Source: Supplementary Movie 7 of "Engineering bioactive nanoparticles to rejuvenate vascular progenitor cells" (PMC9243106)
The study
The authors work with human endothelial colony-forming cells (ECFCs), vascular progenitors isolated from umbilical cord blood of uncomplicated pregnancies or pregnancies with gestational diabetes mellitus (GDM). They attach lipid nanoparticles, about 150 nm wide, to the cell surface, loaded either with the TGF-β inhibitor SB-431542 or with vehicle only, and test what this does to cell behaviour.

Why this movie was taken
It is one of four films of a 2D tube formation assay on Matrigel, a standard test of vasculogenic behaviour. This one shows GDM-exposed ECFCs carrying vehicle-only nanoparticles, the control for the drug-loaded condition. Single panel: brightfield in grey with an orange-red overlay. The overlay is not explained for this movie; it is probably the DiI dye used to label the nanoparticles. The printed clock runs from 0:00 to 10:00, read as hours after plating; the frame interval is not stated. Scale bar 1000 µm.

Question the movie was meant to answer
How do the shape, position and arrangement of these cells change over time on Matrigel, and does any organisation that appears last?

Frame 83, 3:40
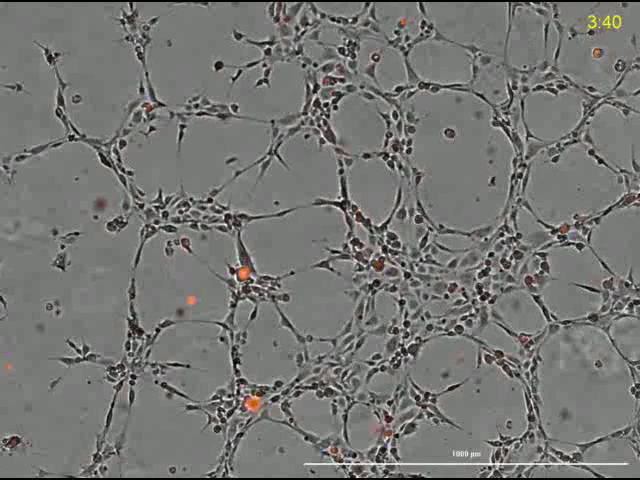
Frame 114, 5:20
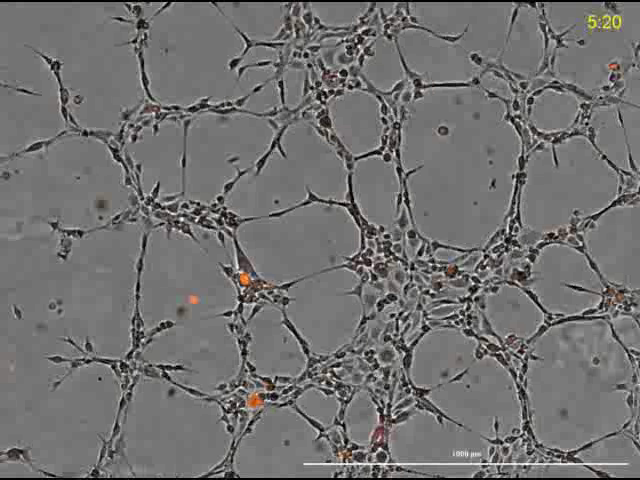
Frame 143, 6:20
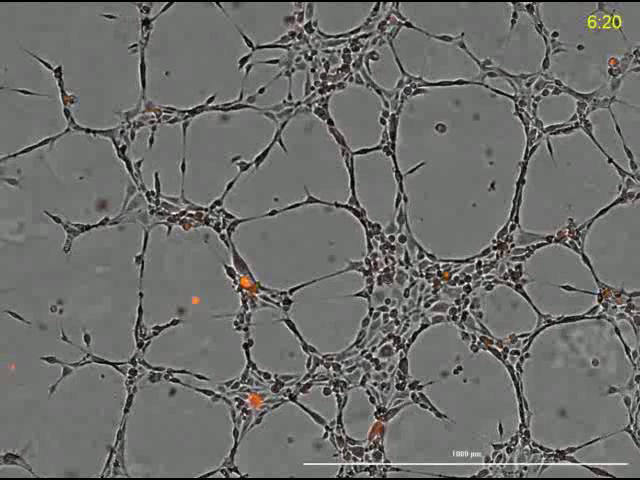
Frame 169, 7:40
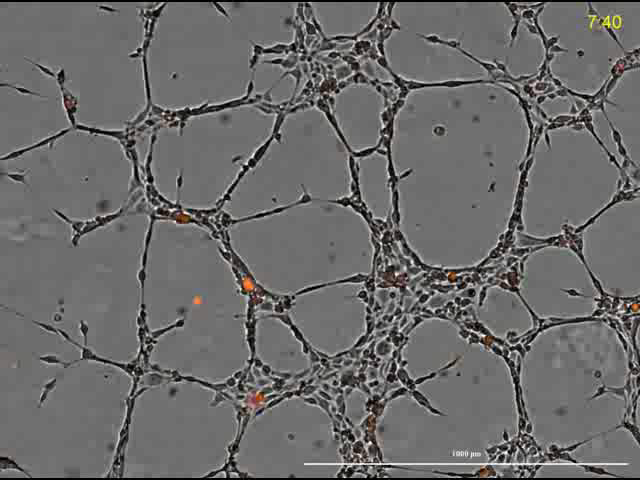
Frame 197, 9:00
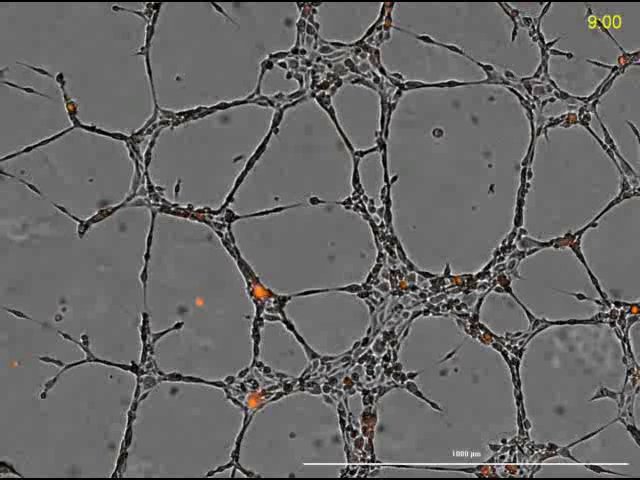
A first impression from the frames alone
A one-cell bridge opens while its cell apparently divides, then is rebuilt through the daughters (event 1). Seen: the bridging spindle cell separates by 6:00, two small dark bodies lie in its place at 6:20, and by 6:40-7:20 they have elongated and joined a branch regrowing from the plexus. Inference: mitotic rounding releases the link and the daughters reuse it. Mitotic rounding is known to weaken matrix adhesion, but division as a cause of reversible link loss would be a separate failure mode from tension breakage, and would change how link loss is scored in tube assays.

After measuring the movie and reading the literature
A bridging cell divides and briefly loosens its link
A single cell spanning a gap in a forming vessel-like network appears to divide and re-stretch along the same line, but whether division truly breaks the link is unproven, because some links survive division and others fail without it.

Three tests the claim needs cannot be run here: a nuclear marker to prove mitosis, faster and finer imaging to prove that the link is cut, and a division block to show cause. What follows is shape evidence.

A slender endothelial cell spans a void between the central plexus and the opposite cord from about 5:00. The film holds about 31 distinct images, 20 min apart. The cell shortens from 26 px at 5:20 to 12 px at 6:00, is a pair of touching round bodies at 6:20, and lengthens to 36 px by 7:00 along the same line. No other cell is seen to arrive. The same series occurs in five further selected cells: a branch-tip cell and a cord node cell in this film, two cells in Movie 6 and one in Movie 8. Division is therefore the likely reading, though inferred.

Opening is less secure. At 6:00 the link is no fainter than before (0.12); it fades at 6:20 (0.35), while a remnant thread remains. Another thin link fades and recovers over the same hour with no rounding, so compression can mimic a gap. Across five link or cord cells that appear to divide, continuity weakens in three (event 1, the node cell, Movie 8) and is kept in two (both Movie 6). The node cell is the clearest for opening: it loses its arms at 9:00-9:20 and is continuous on one side at 9:40. The Movie 8 cell had begun to lose one thread before rounding. Two main-film links fail without any rounding, one from the same plexus node. Division is thus neither necessary nor sufficient.

The 'rebuilding' is temporary. The daughters part at 8:00, leaving a longer gap (0.35-0.38 at 8:20-9:00). By eye a fine process spans it again from 9:20, but the measure does not confirm this (0.48 at 10:00). In Movie 8 the daughters also part, at 9:20, and remain apart. That is two of four such cells followed for at least 80 min.

In the passages and Fig. 5 examined, the paper counts closed networks and does not describe division in this assay; Supplementary Fig. 8 was not viewed. The nearest known work shows daughters respreading along retraction fibres in epithelial cells, and zebrafish sprout cells dividing without breaking the network. What is left as new is the setting, and a hint, from two cells, that daughters moving apart may cost one-cell links more than rounding does.

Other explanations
(1) Tension break plus two pre-existing cells: about 0.08. FOR: a second link from the same plexus node breaks at 5:40-6:00 without division, and a further link is lost at 7:20-7:40. AGAINST: no second cell is seen near the spindle beforehand; the doublet lies where the spindle was. (2) Fragmentation or death: about 0.04. AGAINST: both bodies elongate and no debris follows; one is followed to 10:00. (3) Gap only: thread never severed, hidden by compression or focus: about 0.55. FOR: remnant thread, false gap in another link, Movie 6 strands kept. AGAINST: the node cell loses both arms at 9:20. It cannot explain the doublets. (4) The plexus-side arm at 7:20-8:20 is a plexus cell and not the lower daughter: about 0.3. FOR: bead and arm merge at 7:00 and identity is lost. AGAINST: the merged body divides smoothly into two.

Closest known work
Nearest: PMC7614879 (opened): mitotic cells stay tied by retraction fibres and daughters respread along them into the mother's footprint; severing prevents this. Same mechanism proposed; differs: MCF10A epithelial cells, not an endothelial bridge. PMC4610218 (opened): zebrafish sprout endothelial cells round and divide without disrupting the network; differs: in vivo, continuity kept. PMC3013101 (opened): HUVEC on Matrigel at 4 min intervals, minimal proliferation, later degradation; no link between division and loss of a tube. PMC10104879, PMC9106588 (abstracts only): matrix adhesion falls at mitotic entry. Left as new: only the setting, a one-cell bridge on Matrigel, and the later parting of daughters. Searches 22, 32, 38 found no such report; they cover titles and abstracts only.

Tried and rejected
Doublet template matching: 1,921-2,683 hits per movie, mostly debris and spindles, so no division rate. Round-body detector: 118-127 candidates per movie; recovers event 1, the tip and the node cell but is not specific; an earlier version gave no output. Upper-right link at 7:40: brief end gap with no doublet, so not counted as a division. Fixed-coordinate link intensity: rejected for drift. Darkness is not conserved (Movie 8: about 3,300-3,475 before, 2,556 when round, 4,708 for both daughters), so it cannot prove division. A per-link break rate with and without division was not measured.

